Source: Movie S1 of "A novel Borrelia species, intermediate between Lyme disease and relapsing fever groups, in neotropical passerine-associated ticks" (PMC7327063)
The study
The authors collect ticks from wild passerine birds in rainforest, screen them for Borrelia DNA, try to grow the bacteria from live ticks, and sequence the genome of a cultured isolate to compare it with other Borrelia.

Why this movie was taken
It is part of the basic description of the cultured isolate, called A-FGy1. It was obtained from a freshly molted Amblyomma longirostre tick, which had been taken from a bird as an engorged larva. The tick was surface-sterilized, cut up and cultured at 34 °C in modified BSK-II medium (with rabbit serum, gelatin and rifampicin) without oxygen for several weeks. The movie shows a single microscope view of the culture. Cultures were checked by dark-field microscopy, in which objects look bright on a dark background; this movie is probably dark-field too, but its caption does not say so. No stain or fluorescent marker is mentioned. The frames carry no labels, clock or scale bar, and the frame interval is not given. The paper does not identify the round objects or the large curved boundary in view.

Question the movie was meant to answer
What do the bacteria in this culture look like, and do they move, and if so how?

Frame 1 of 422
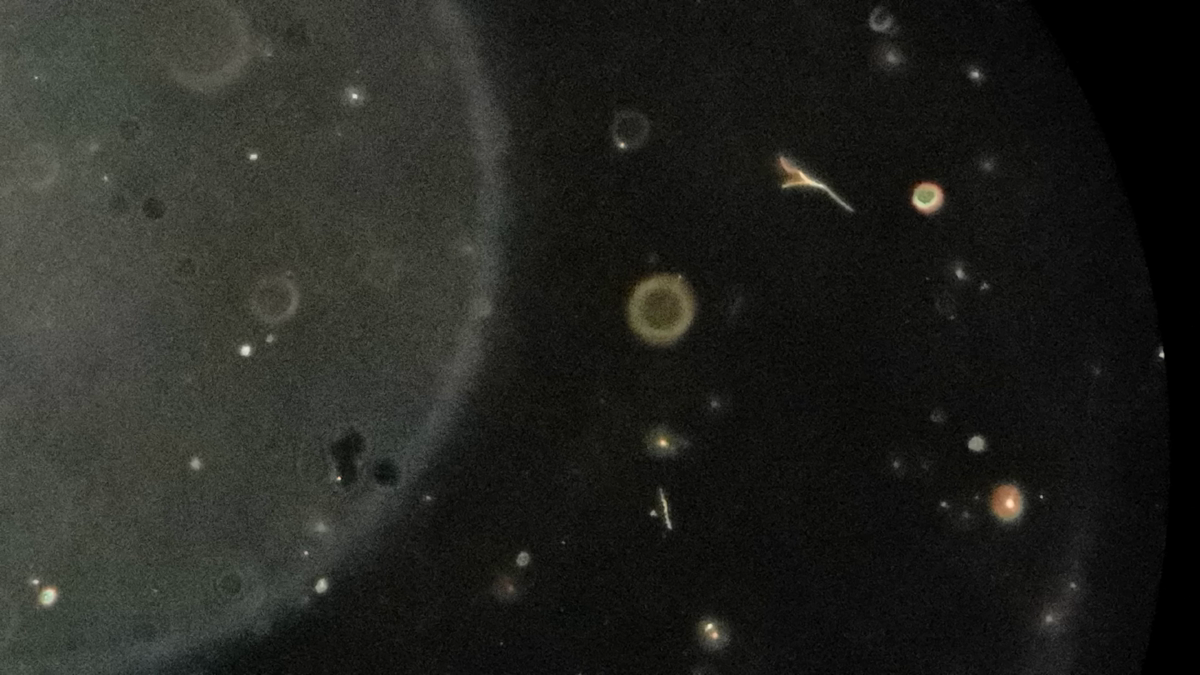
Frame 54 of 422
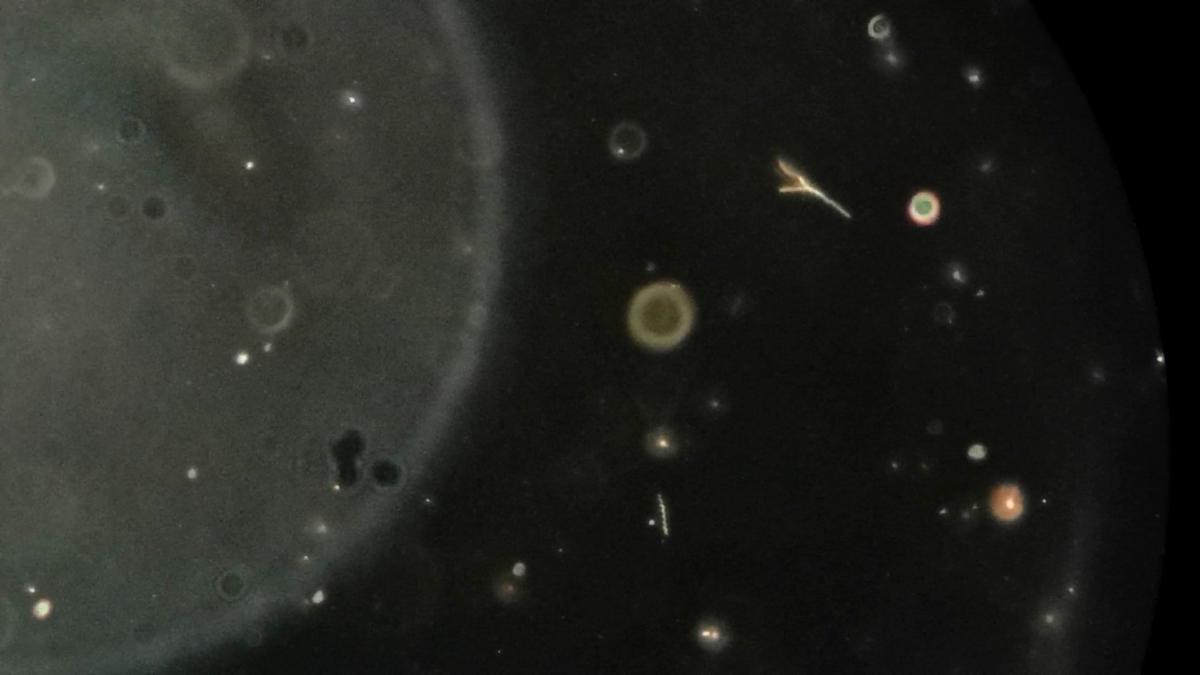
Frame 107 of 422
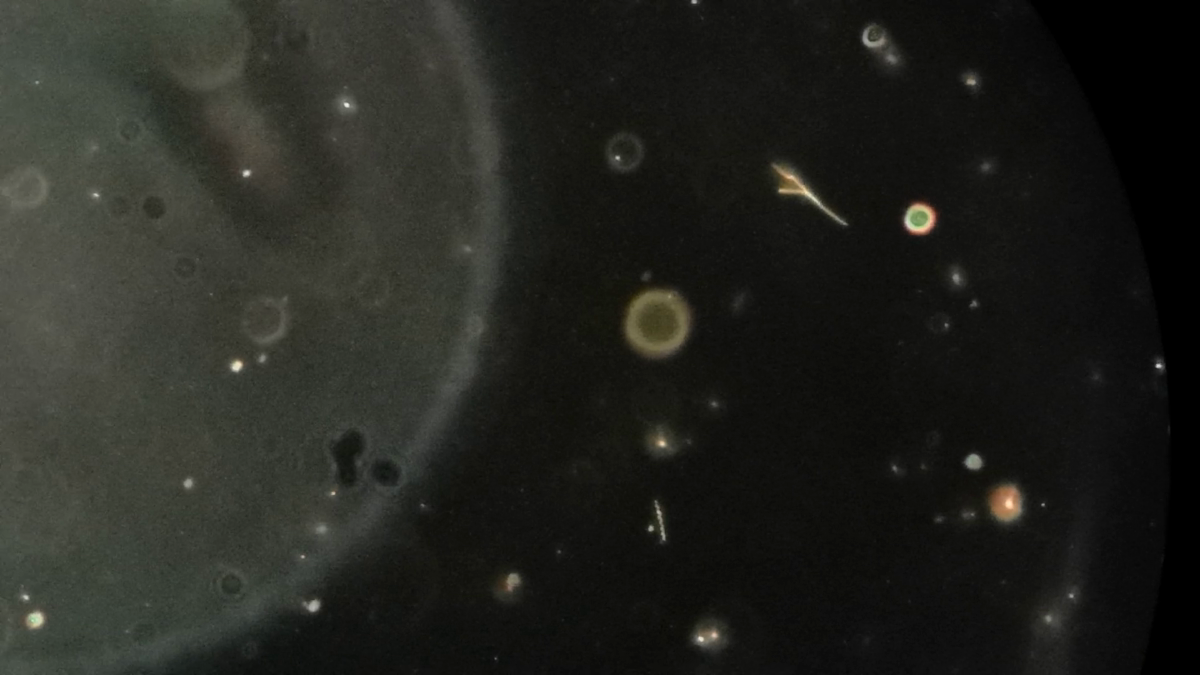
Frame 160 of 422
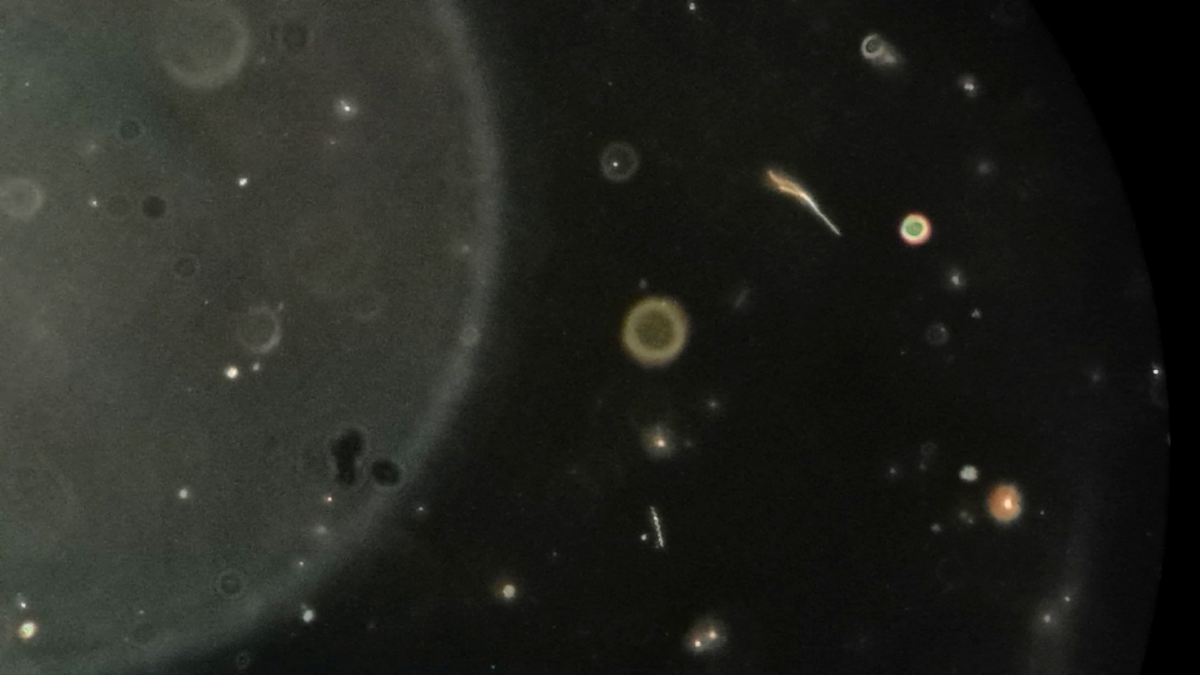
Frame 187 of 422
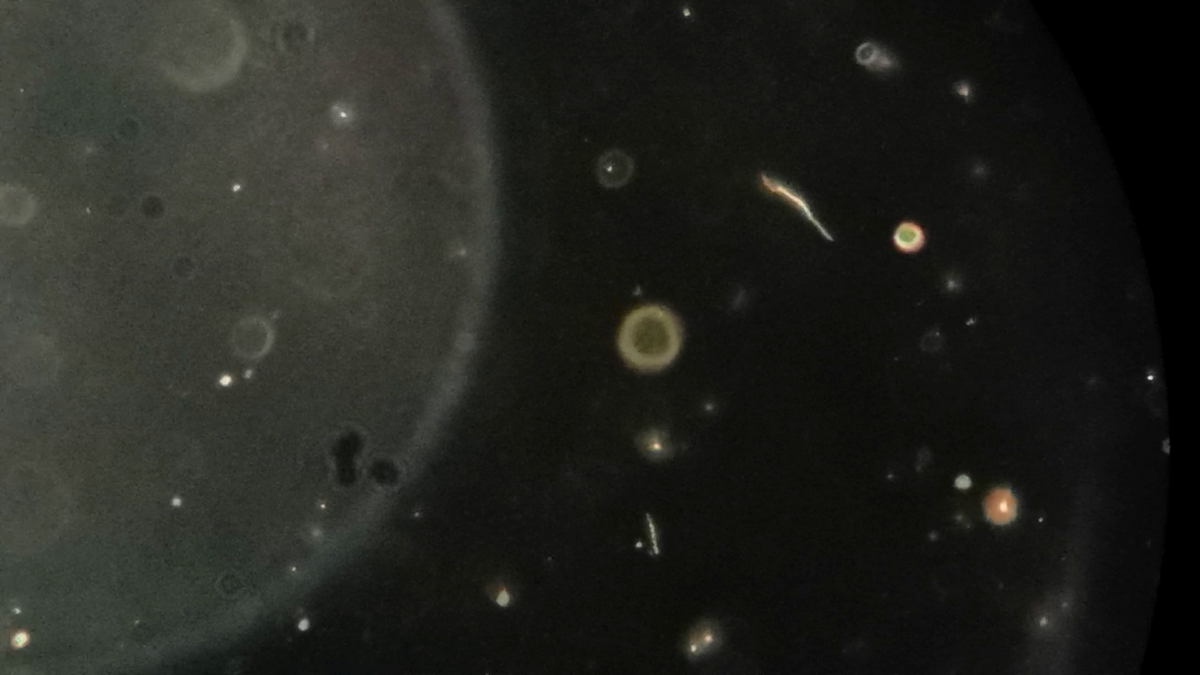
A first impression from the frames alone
The faint rod moves steadily off the line of the drift, roughly along its own axis. Seen: measured from granules stuck to the glass, the rod advances in one direction across all four sheets, while the large ring, compact ring, wavy cell and most specks drift the other way. By eye its path is not exactly opposite to the drift. It is turned by very roughly 30 degrees toward the rod's own long axis, and the progress looks even through the stage shifts. Inference: a simple return flow at another depth should carry a particle nearly antiparallel to the main drift, whereas a spirochete swimming or creeping along a surface should follow its axis. The oblique course therefore tilts the balance slightly toward active motion, and this rod may be the only motile bacterium in view. Against this, flow direction can turn with depth, the displacement is less than one wavy-cell length, no waves are resolved, and the path angle comes from hand estimates.

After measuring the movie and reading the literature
Faint rod moves against the nearby flow
In a movie of a new Borrelia culture, one faint rod-shaped object moves slowly against the drift that carries every loose speck we could track, which hints at swimming, but two blurred rings at another depth move in much the same direction, so passive flow is not ruled out.

A drop of Borrelia culture flows, so moving objects need not be swimming. One faint rod stands out. The experiments that would decide the matter (killed cells, beads, a focus series, a second movie) do not exist here, and one available check came out partly against swimming: two passive-looking rings share the rod's course.

The motion itself is real. Against stuck granules that hold position to half a pixel, the rod goes up and right at about 45 deg (95% CI 32-56), while the drift runs down and slightly left at about -105 deg. It is about 30 deg away from exactly opposite, as the first reader estimated. Its path lies near its axis (mean 58 deg) but not on it, and its progress is less even than described. Of 43 other tracked specks none moves clearly against the drift: 13 are stationary and 30 follow it. The other two candidate bacteria, the wavy cell and a thin rod, also go with it.

The reader expected a return flow to be exactly opposite. That fails: of six faint defocused rings, two go up-right at 56-63 deg and nearly the rod's speed, two follow the drift, and two hardly move. Direction alone proves nothing.

Depth decides. Stuck specks show a core with a soft halo, which weakens in faster specks (rank correlation -0.71), as expected if flow rises away from a wall. The rod's blur best matches specks drifting at 5-8 px per 100 frames, and none of the 17 moving halo-class specks goes against the drift. The reversing rings have a different, much stronger blur. So the rod probably moves against the fluid at its own depth. But this gauge is loose: halo-class specks span 1 to 19 px per 100 frames, one reference speck was inconsistent, and only two moving specks lie within 150 px of the rod.

If the rod swims along its axis, the drift it must be fighting is about 5 px per 100 frames, close to what matching specks show; the uncertainty, 0.8 to 17, is wide.

I put active motion at about 50% and passive return flow at about 38%. No body wave is seen, and the rod's slow turning is shared by the drifting cells, so it adds no support.

The paper's caption says three motile bacteria are apparent, without identifying or measuring them. Swimming and surface movement of spirochetes are well known. What is left as new is modest: a drift-corrected measurement singling out one rod as the likeliest mover in this view.

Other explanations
1. Passive return flow at another depth, probability about 0.38. For: rings B and C, 2 of 6 fitted rings, move at 56-63 deg and nearly the rod's speed; their headings are only 11-18 deg from the rod's, and the rod's 95% CI ends at 56 deg. Reverse flow therefore exists and is oblique too. Against: B and C have strongly defocused sharp rings (radius 42-46 px), the rod a mild core and halo; rings D and E (radius 20-23 px) go with the drift. Colour could not settle which side of focus each lies on.
2. Rod tugged by a strand, tethered, or in a small eddy, probability about 0.1. For: only 2 moving specks lie within 150 px to map local flow. Against: those two go with the drift; rod travel is one-way near its axis.
3. Tracking, stage or focus artefact, probability about 0.02. Against: references hold within 0.5 px; defocused ring A shifts only about (1, 5 down) px with the focus change, the wrong way.
4. Brownian wandering alone, negligible: detrended wobble 1.0 px rms, like free specks (0.9-1.5), against 26 px net travel.

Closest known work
Nearest: PMC7327063 (source; passages opened): same movie, states that three bacteria are motile. Left as new: which object moves independently of the flow, and by how much.
PMC5318424 (passages opened): review; constant swimming in liquid culture and mixed motion states in 3% gelatin (citing Harman 2012, not opened). Same behaviour, other species, no drift test.
PMC7921401 (passages opened): wriggling and lunging Borrelia in matrix; other species and setting.
PMC7419657 (passages opened): Leptospira crawling on surfaces, with speed and MSD criteria.
PMC5387694 (passages opened): non-motile rod-shaped and round Borrelia forms; shape does not prove motility.
PMC2237901 (abstract only): tethered B. burgdorferi at about 1,636 um/min, far faster.

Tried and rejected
- Opposite or oblique motion alone as proof: rejected, 2 passive-looking rings share it.
- Axis turning as a sign of activity: rejected, all three candidate cells turn clockwise.
- Colour fringes to sign the defocus: channels too alike.
- Hough linking of faint rings found few, so A-F were fitted by hand-seeded circles. The first grid fit failed its control ring; NCC on ring F was unreliable.
- Trackers on the faint vesicle and f937 jumped to neighbours and were not used.
- Jitter: rod like free specks, not decisive.
- Rod-drift speed correlation: 0.04 and -0.09 from 13 noisy steps, against 0.70 between the two drifting rings; not decisive.

